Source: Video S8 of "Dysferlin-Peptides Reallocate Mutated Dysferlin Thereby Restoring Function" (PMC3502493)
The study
Mutations in the gene for dysferlin, a muscle membrane protein involved in membrane repair, cause a limb-girdle muscular dystrophy (LGMD2B). The authors add short peptides copied from dysferlin, coupled to the cell-penetrating peptide TAT, to muscle cells carrying missense-mutated dysferlin, and test what the peptides do to the protein and the cells.

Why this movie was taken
To follow the fate of one peptide after it is given to living cells. The culture is of primary human muscle cells from a patient homozygous for DYSF p.L1341P, kept in fusion medium for seven days to form myotubes. Peptide B2 (10 dysferlin residues including the mutation, plus TAT) carries the fluorescent dye ATTO-495-ME, shown in red; it was added at 10 µM immediately before imaging. Grey is a transmitted-light view of the cells. Single panel, 37°C, 5% CO2. The green clock appears to read hours:minutes:seconds, from 00:00:00 to 10:07:25, about 4 min per frame; the paper describes 14 h of observation. No scale bar.

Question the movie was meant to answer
Where is the labelled peptide over time after it is added, in relation to the cells and their parts?

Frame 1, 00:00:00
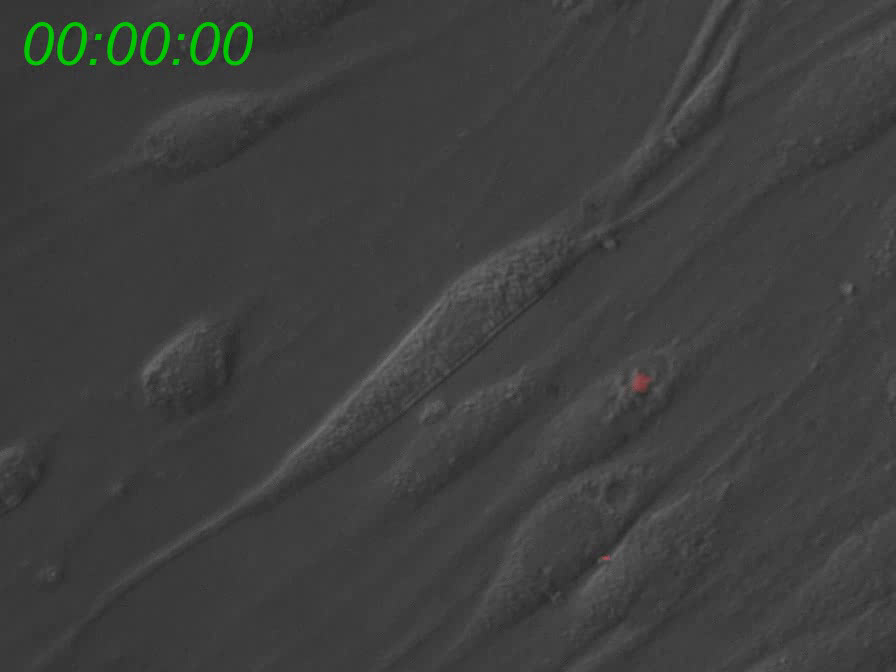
These are a dysferlin patient's muscle cells, just exposed to a peptide they have barely begun to take up. Dysferlin normally sits in the muscle plasma membrane and in vesicles, and helps reseal tears by Ca2+-dependent membrane fusion. In other work, missense-mutated dysferlin is often misfolded, retained and degraded, so too little reaches the membrane. Peptide B2 must enter the cell to act on that protein. Its cationic TAT segment typically binds surface heparan sulfate and is endocytosed, although direct crossing of the membrane is also described at micromolar doses. The movie can therefore test whether B2 stays at the surface, collects in vesicles, or spreads to the cytosol and nucleus.

The cells are attached, elongated and mostly aligned, as differentiating muscle cells are. One long, thick, granular cell with tapering processes is probably a myotube, but its nuclei cannot be counted here. Most cells show no detectable peptide. One compact cluster lies over the granular, vacuolated end of a spindle cell, and a smaller spot sits where two neighbours meet. These may be peptide aggregates on the membrane, very early uptake or autofluorescent lysosomal material. The dark medium, despite 10 µM peptide, suggests that only concentrated label is visible at this display setting.

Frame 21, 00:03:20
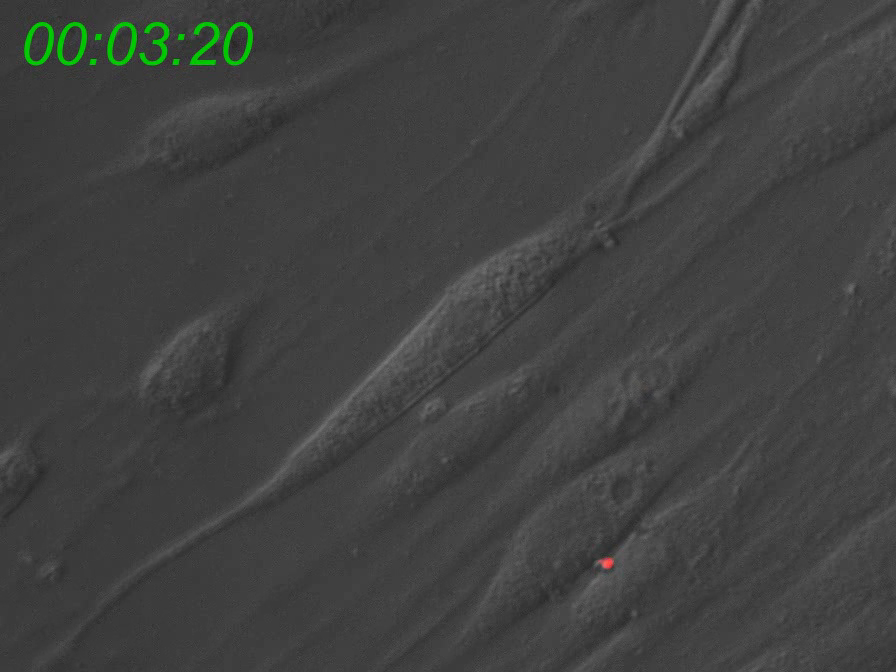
Two local deposits of B2 behave in opposite ways, and the cells as a whole still show no detectable uptake. The cluster over the vacuolated end of the spindle cell shrinks quickly, to a faint point within about 70 s and almost nothing by 3 min. Meanwhile, the deposit where two neighbours meet grows steadily from a sliver into a bright, compact spot.

The cluster leaves no spreading cytosolic or nuclear signal, so it gives no evidence of release into the cell. It was probably a loosely attached aggregate that dissolved or lifted off, although bleaching or a focus shift could also dim it. Its loss makes stable autofluorescent lysosomal material less likely. The growing spot fits TAT peptide accumulating on anionic surface sugars or aggregating in the cleft between cells. A focus drift could contribute to both changes, and internalization cannot be told from surface binding here.

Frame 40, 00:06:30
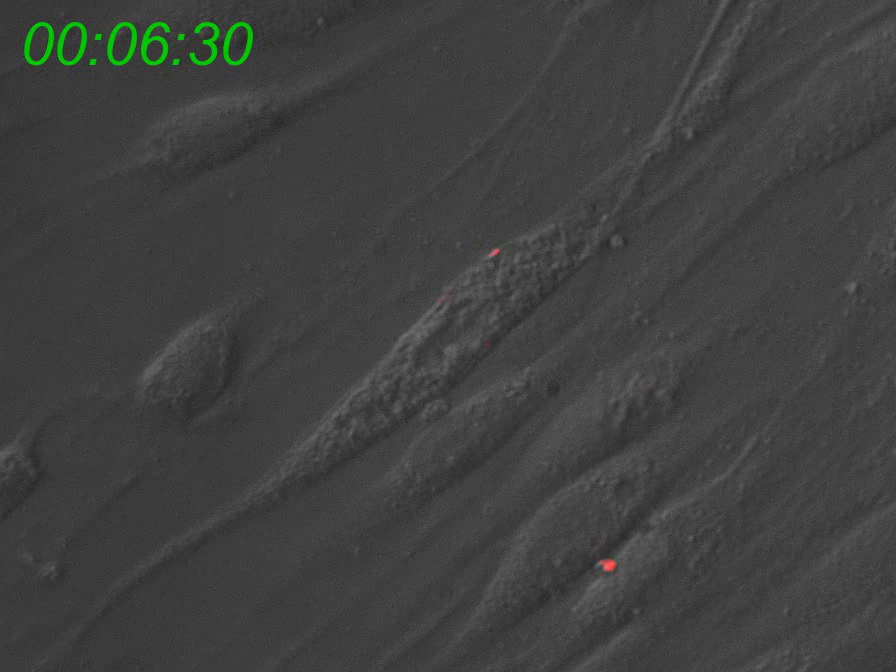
The long granular cell, probably a myotube, undergoes a rapid injury-like change, and B2 appears on it only afterwards. Its granules begin to coarsen at about 04:30, and between 05:50 and 06:00 its smooth, bright-edged surface gives way along the whole body, exposing an oval area that may be a nucleus. From 06:10 a small B2 deposit marks its margin, and by 06:30 there are two on one side and a fainter one on the other. Neighbouring cells do not coarsen this way, so focus drift alone is unlikely.

A change completed in about 90 s suggests loss of membrane integrity or of ion and water balance, with the cytoplasm condensing around organelles. Dysferlin-deficient membrane would plausibly reseal poorly, but peptide toxicity, light damage or prior cell stress could be the trigger. In other cells a dye coupled to TAT sensitized the plasma membrane to light, whereas the same dye and TAT uncoupled did not (PMC3056768). B2 may then bind newly exposed anionic sites or enter at leaks; the edge spots do not decide between these. No diffuse cytosolic or nuclear signal is visible, so rupture is unproven.

The deposit between the two neighbours persists, still compact, without visible spread into either cell.

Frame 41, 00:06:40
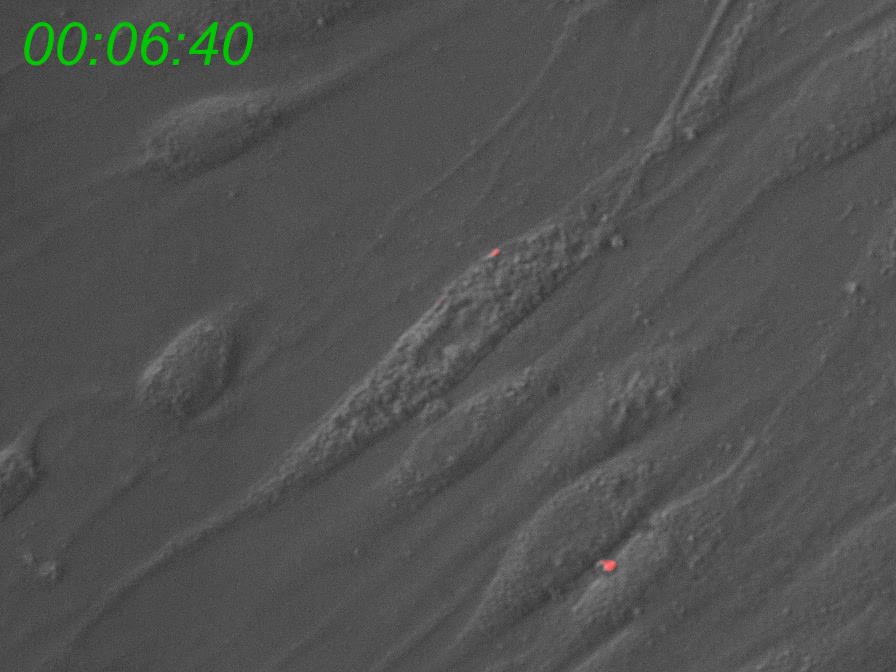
The cells hold steady over these 10 s, and B2 still shows no detectable spread into cytoplasm or nuclei. The long cell, probably a myotube, stays coarsely granular along its body, so its change was not a passing flicker. It keeps its outline and attached processes, without visible blebbing, swelling or retraction. That argues against rapid collapse, but a small leak or a partly resealed membrane would look the same here.

B2 remains clearest at one point on this cell's margin, while a second spot on the same side is weaker. The faint spot on the opposite margin is no longer detectable, but the stable deposit between the two neighbours also dims, by about a quarter, as the transmitted-light view brightens in one step. An imaging change probably hides the faint spot, so its loss is no evidence that bound peptide left the cell. The deposit between the neighbours persists as a compact spot, more consistent with aggregated or bound peptide than with free, diffusing peptide.

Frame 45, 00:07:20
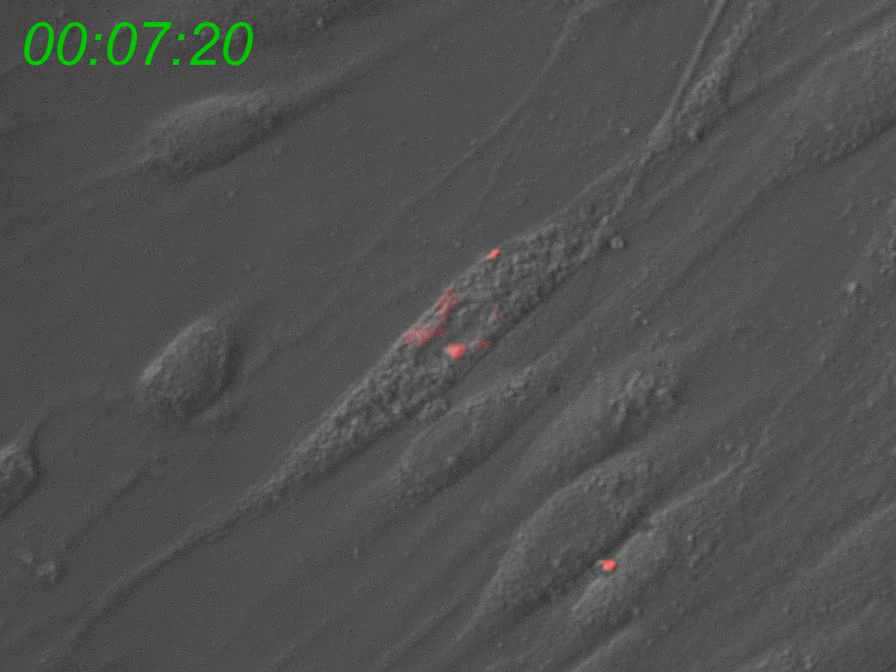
The granular cell, probably a myotube, now appears to be taking up B2 through a local entry zone, while its neighbours still show none. A second patch appears on the same margin at 06:50. By 07:00 B2 marks a raised body inside the oval area, and by 07:20 the margin patches have widened inward and joined around one side of the oval, with weaker spots opposite.

Growth over tens of seconds, after the cell coarsened, fits entry through a leaky membrane better than endocytic uptake and trafficking. The bright internal spot coincides with a structure already visible at 06:40, so B2 is probably binding there. If the oval is a nucleus, that body could be a nucleolus; arginine-rich TAT peptides bind RNA and concentrate in nucleoli in other cells. Without optical sections, binding to the overlying surface remains possible.

The cell's tapering ends still lack detectable B2, suggesting that binding slows its spread. The deposit between the two neighbours stays compact, so aggregation there does not lead to visible entry.

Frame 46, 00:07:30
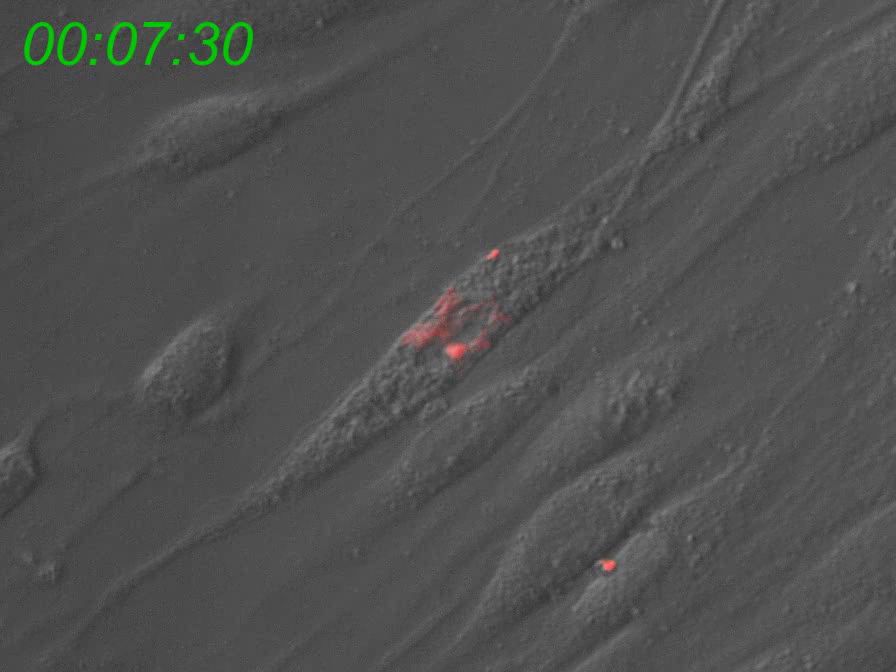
B2 is advancing around the oval inside the granular cell, and within 10 s the patches on its near side have gained fine strands along the upper and far borders, making a nearly complete but uneven ring. Much of the oval's interior stays weakly labelled, so B2 is following its surroundings rather than filling it. If the oval is a nucleus, B2 is probably binding perinuclear membranes or RNA-rich cytoplasm. A free peptide of about 3 kDa should pass nuclear pores and cross this cell within seconds, so such a slow, patchy advance implies strong binding along the way. A large vacuole with B2 on its surface would look similar.

The brightest body now appears to lie on the ring's border, which weakens my nucleolus suggestion.

The separate spot on the cell's margin stays compact, as does the deposit between the two neighbours, so surface accumulation alone does not produce this spread. Neighbouring cells still show no detectable uptake.

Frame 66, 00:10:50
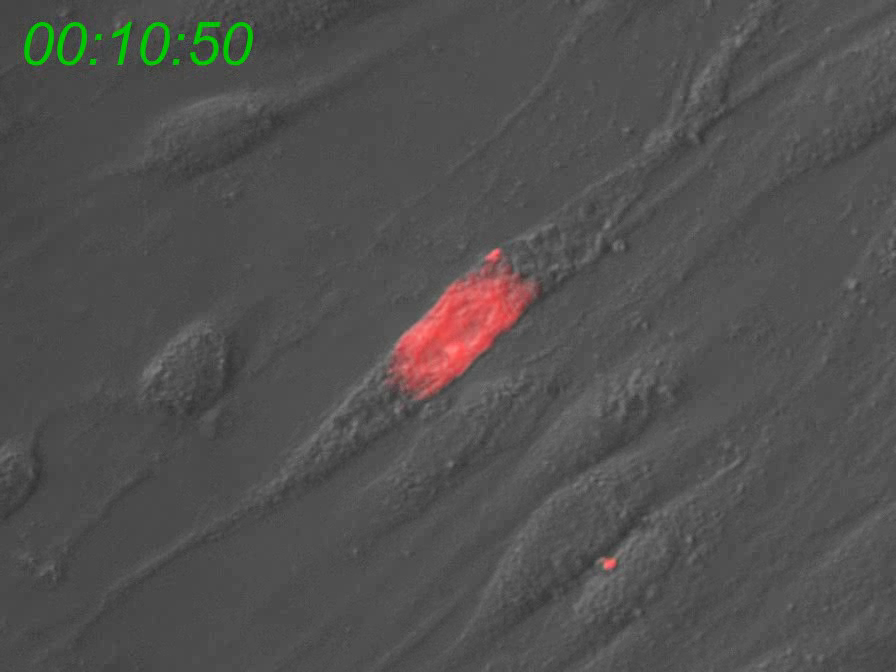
B2 now occupies the whole width of the granular cell's middle segment, and peptide is still accumulating there. The patchy ring thickens by 08:00, fills most of the segment by about 09:10, then creeps more slowly toward both ends. Fast local filling followed by a slowing front fits peptide entering through a limited leak and being captured by abundant anionic sites, probably RNA, membranes and proteins, which must fill before B2 moves further.

The granular ends remain unlabelled although the same medium bathes them, so entry through the whole surface is unlikely. Continued accumulation suggests the leak has not resealed, as expected with defective dysferlin, but bound peptide could keep redistributing after closure, and no healthy cell is shown for comparison.

The oval's outline persists within the signal, but label above or below it could hide whether B2 is inside a nucleus. The bright body stands out less as its surroundings catch up. Neighbouring cells still show no uptake, and the deposit between two of them stays compact.

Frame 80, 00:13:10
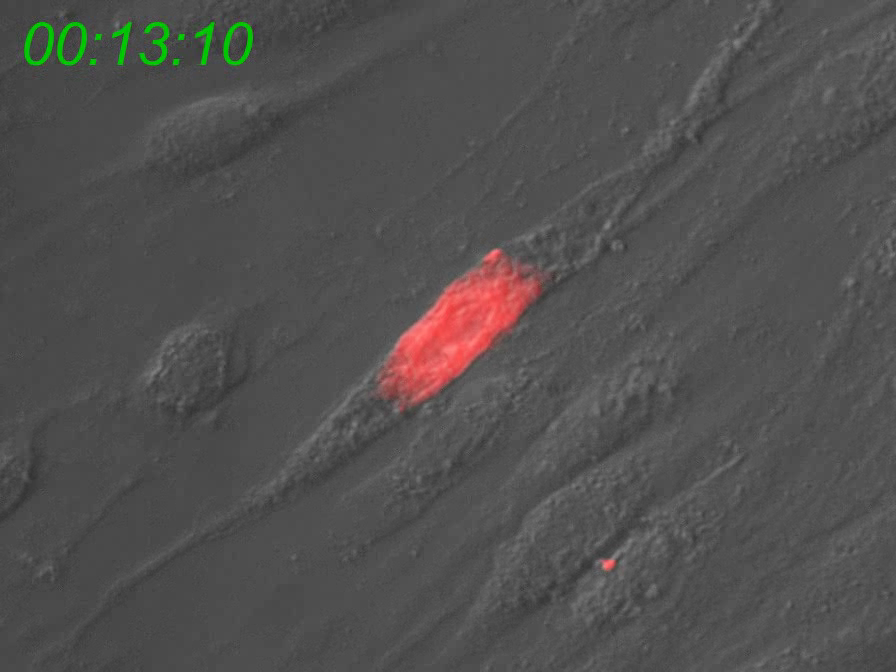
B2 is still creeping along the granular cell, and some other cells now begin to look injured before any peptide is visible in them. The two neighbours flanking the compact deposit become steadily more granular from about 11:00 to 12:00, and one has a less distinct tapering end. The granular cell and an outlying spindle cell do not sharpen meanwhile, so a shared focus drift is a poor explanation. A separate cell has become rounder and coarser, with a smooth curved outline beside it by 13:10, probably a membrane bleb. A bleb forms where plasma membrane lifts from its actin cortex, so these cells are probably losing membrane support or volume control. None shows detectable B2 spread, so visible stress precedes detectable entry here.

In the granular cell, the densest label advances mainly toward the long, thin tail, with a smaller, fainter advance at the opposite end. Both fronts remain ragged, with label outlining granules ahead of the solid region, as expected if organelles, membranes or RNA capture peptide before it can travel further. Unequal binding capacity or a leak nearer one end could explain the asymmetry.

The labelled middle brightens little, suggesting that its binding sites are filling or the display is near saturation. The oval remains outlined, so its content is still unresolved.

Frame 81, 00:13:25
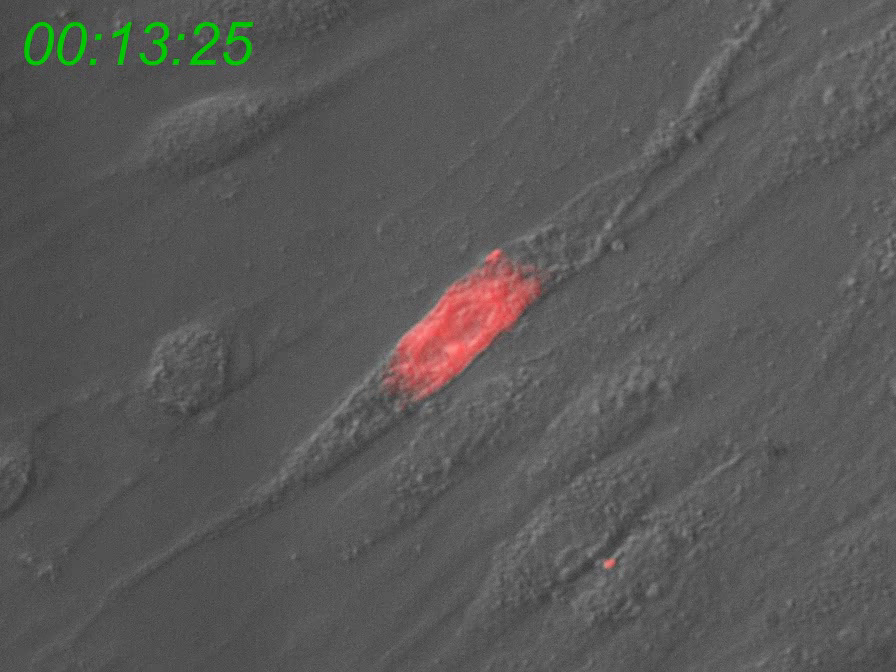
B2 stays confined to the middle of the granular cell, with no convincing advance over these 15 s. Its label looks thinner at both ends, but the unrelated deposit between the two neighbours dims at the same moment and the transmitted-light view brightens. A changed imaging setting or focal plane is therefore likelier than peptide leaving or being degraded.

The new view shows the oval's interior more weakly labelled than its surroundings, and a second, smaller weak area lies nearer the tail. If both are nuclei, B2 is probably binding mostly to cytoplasm and membranes around them, and the cell would be multinucleate, as a myotube should be. Large vacuoles remain possible, and neither area is clearly free of peptide.

The neighbours beside the deposit keep the coarse texture they had gained by 13:10, and one now shows an oval nucleus with an internal body. The rounded cell has smooth outlines on two sides. The imaging step may make these features easier to see, but it cannot explain the coarsening that came before it, so cell stress remains the better reading. No neighbour yet shows detectable uptake, and the deposit stays compact.

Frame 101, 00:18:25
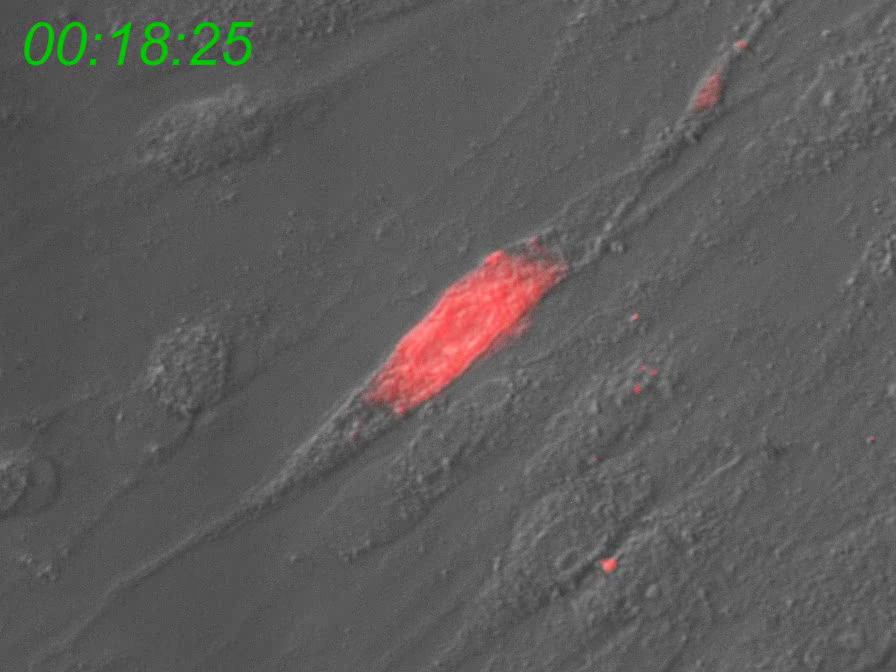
B2 is now gaining access at a second place, while injury-like change spreads through cells that still exclude it. In the granular process opposite the long tail, a small B2 spot appears at about 13:55 and a faint patch follows at about 14:40, strengthening steadily. The stretch between this patch and the labelled middle stays free of detectable peptide, so the patch did not arrive by visible spread. That process lost its smooth outline when the granular cell coarsened, which fits a second leak or binding site in the same damaged cell, although an adjoining cell remains possible.

Several neighbours coarsen at different times: the pair beside the deposit continue, an outlying spindle cell starts at about 14:00, and in another cell a nucleus with a bright internal body becomes distinct. Smooth, rounded outlines, probably membrane blebs, grow beside the rounded cell and appear beside others. The spindle cell next to the granular one also carries a smooth, rounded expansion at its end. Because the cells change at different times, one shift in focus cannot explain them all. Peptide, illumination or earlier stress could be the cause.

In the original segment both fronts creep outward by similar amounts, so the tailward bias has not lasted. From about 16:10 B2 also forms persistent tiny spots on or near neighbouring cells, which could be surface aggregates or early endosomes; none spreads diffusely.

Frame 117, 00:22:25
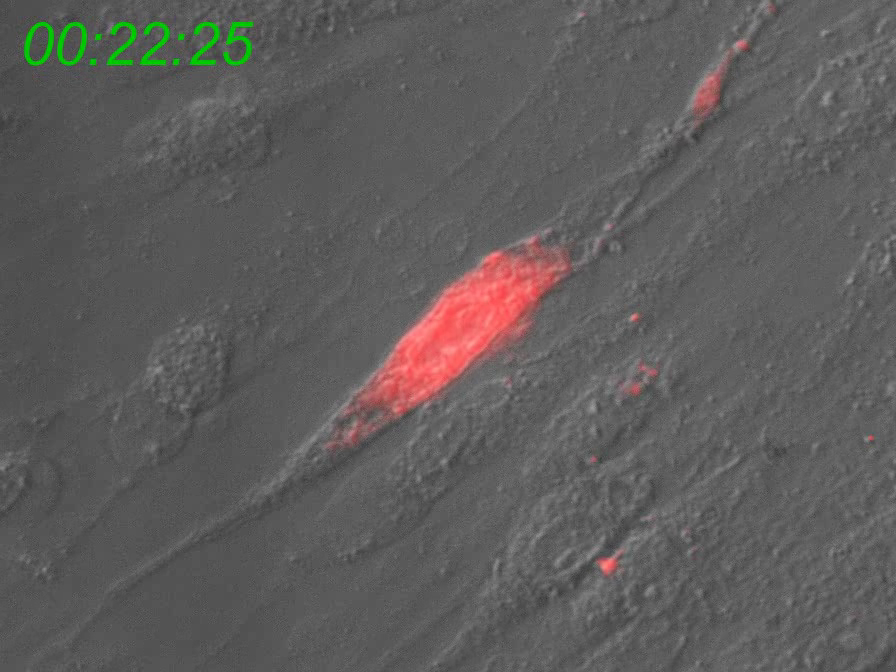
B2 is still moving through the granular cell by capture on its contents, while other cells go on changing without taking it up detectably. Both edges of the solid label gain a little, and the clearest new label lies ahead of the tailward front, where a weak spot was already present at 18:25. Label gathers around granules there, and the gap behind them partly fills by 22:25. Some peptide therefore seems to travel ahead of the densely labelled region, either through the cytoplasm or along the surface, before being captured.

In the far process, the separate patch lengthens toward the spot beyond it, while most of the stretch back to the main segment remains unlabelled. This strengthens the case for separate local entry or binding.

Neighbouring cells keep coarsening, and the rounded outlines beside several of them persist or enlarge, so the probable blebs are not being promptly retracted. Existing B2 spots on these cells grow and a few faint ones appear, while the deposit between two of them extends slightly along their boundary. Continued surface aggregation or early endocytosis could produce these spots. Their cytoplasm still shows no diffuse B2. Coarsening and blebbing alone are therefore not enough for visible entry; their membranes may still be largely sealed, or too little peptide has yet crossed.

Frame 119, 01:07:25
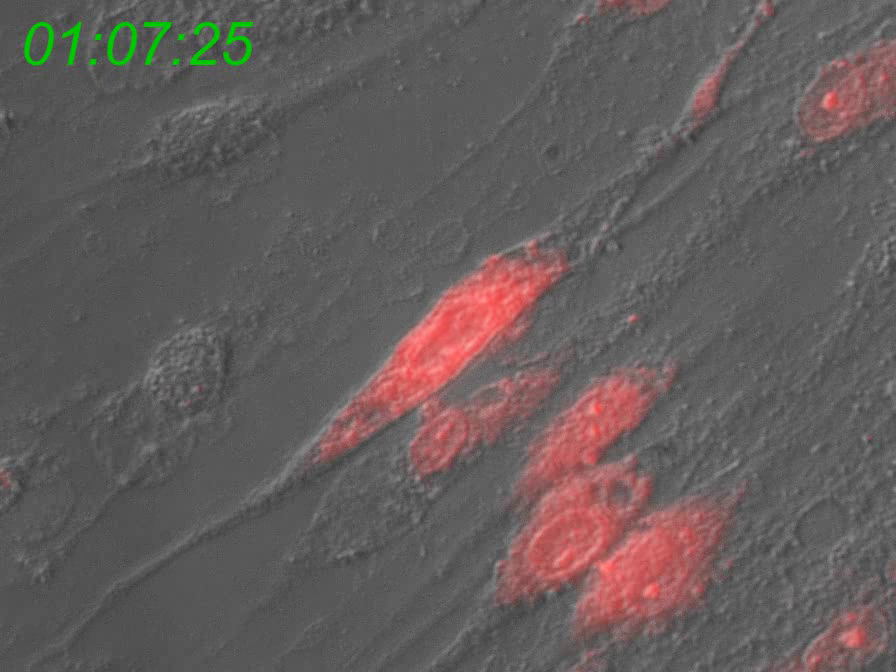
B2 has now entered several cells that had already coarsened, and nuclei are among its first strong binding sites. The half hour after 22:25 was not recorded. By 52:25 B2 outlines oval nuclei and marks bright internal bodies in the cell beside the compact deposit and in the cell next to the granular one, while much of their cytoplasm is only weakly labelled. Two cells farther away are marked chiefly at a large bright body, probably a nucleolus. By 01:07:25 the cytoplasm of several has filled too, and two specks mark the rounded cell. Peptide probably crosses the cytosol at low concentration and is captured first in nucleoli, rich in RNA, and at the nuclear envelope. A round compartment near one nucleus stays much dimmer, probably a vacuole B2 enters poorly.

Diffuse label means B2 has crossed a membrane. In intact HEK293 cells, 10 µM labelled TAT instead made large cytosolic dots (PMC6109075), whereas photodamaged cells released a TAT dye that reached nucleoli as they blebbed and became leaky (PMC3056768). Leakage after injury therefore fits better here than ordinary endocytosis, although direct translocation is not excluded. Large, smooth blebs, without detectable B2, now lie beside several cells.

The granular cell mainly fills the gap toward its tail, consistent with slowing capture. Cells on its other side remain almost unlabelled, so timing differs widely between cells.

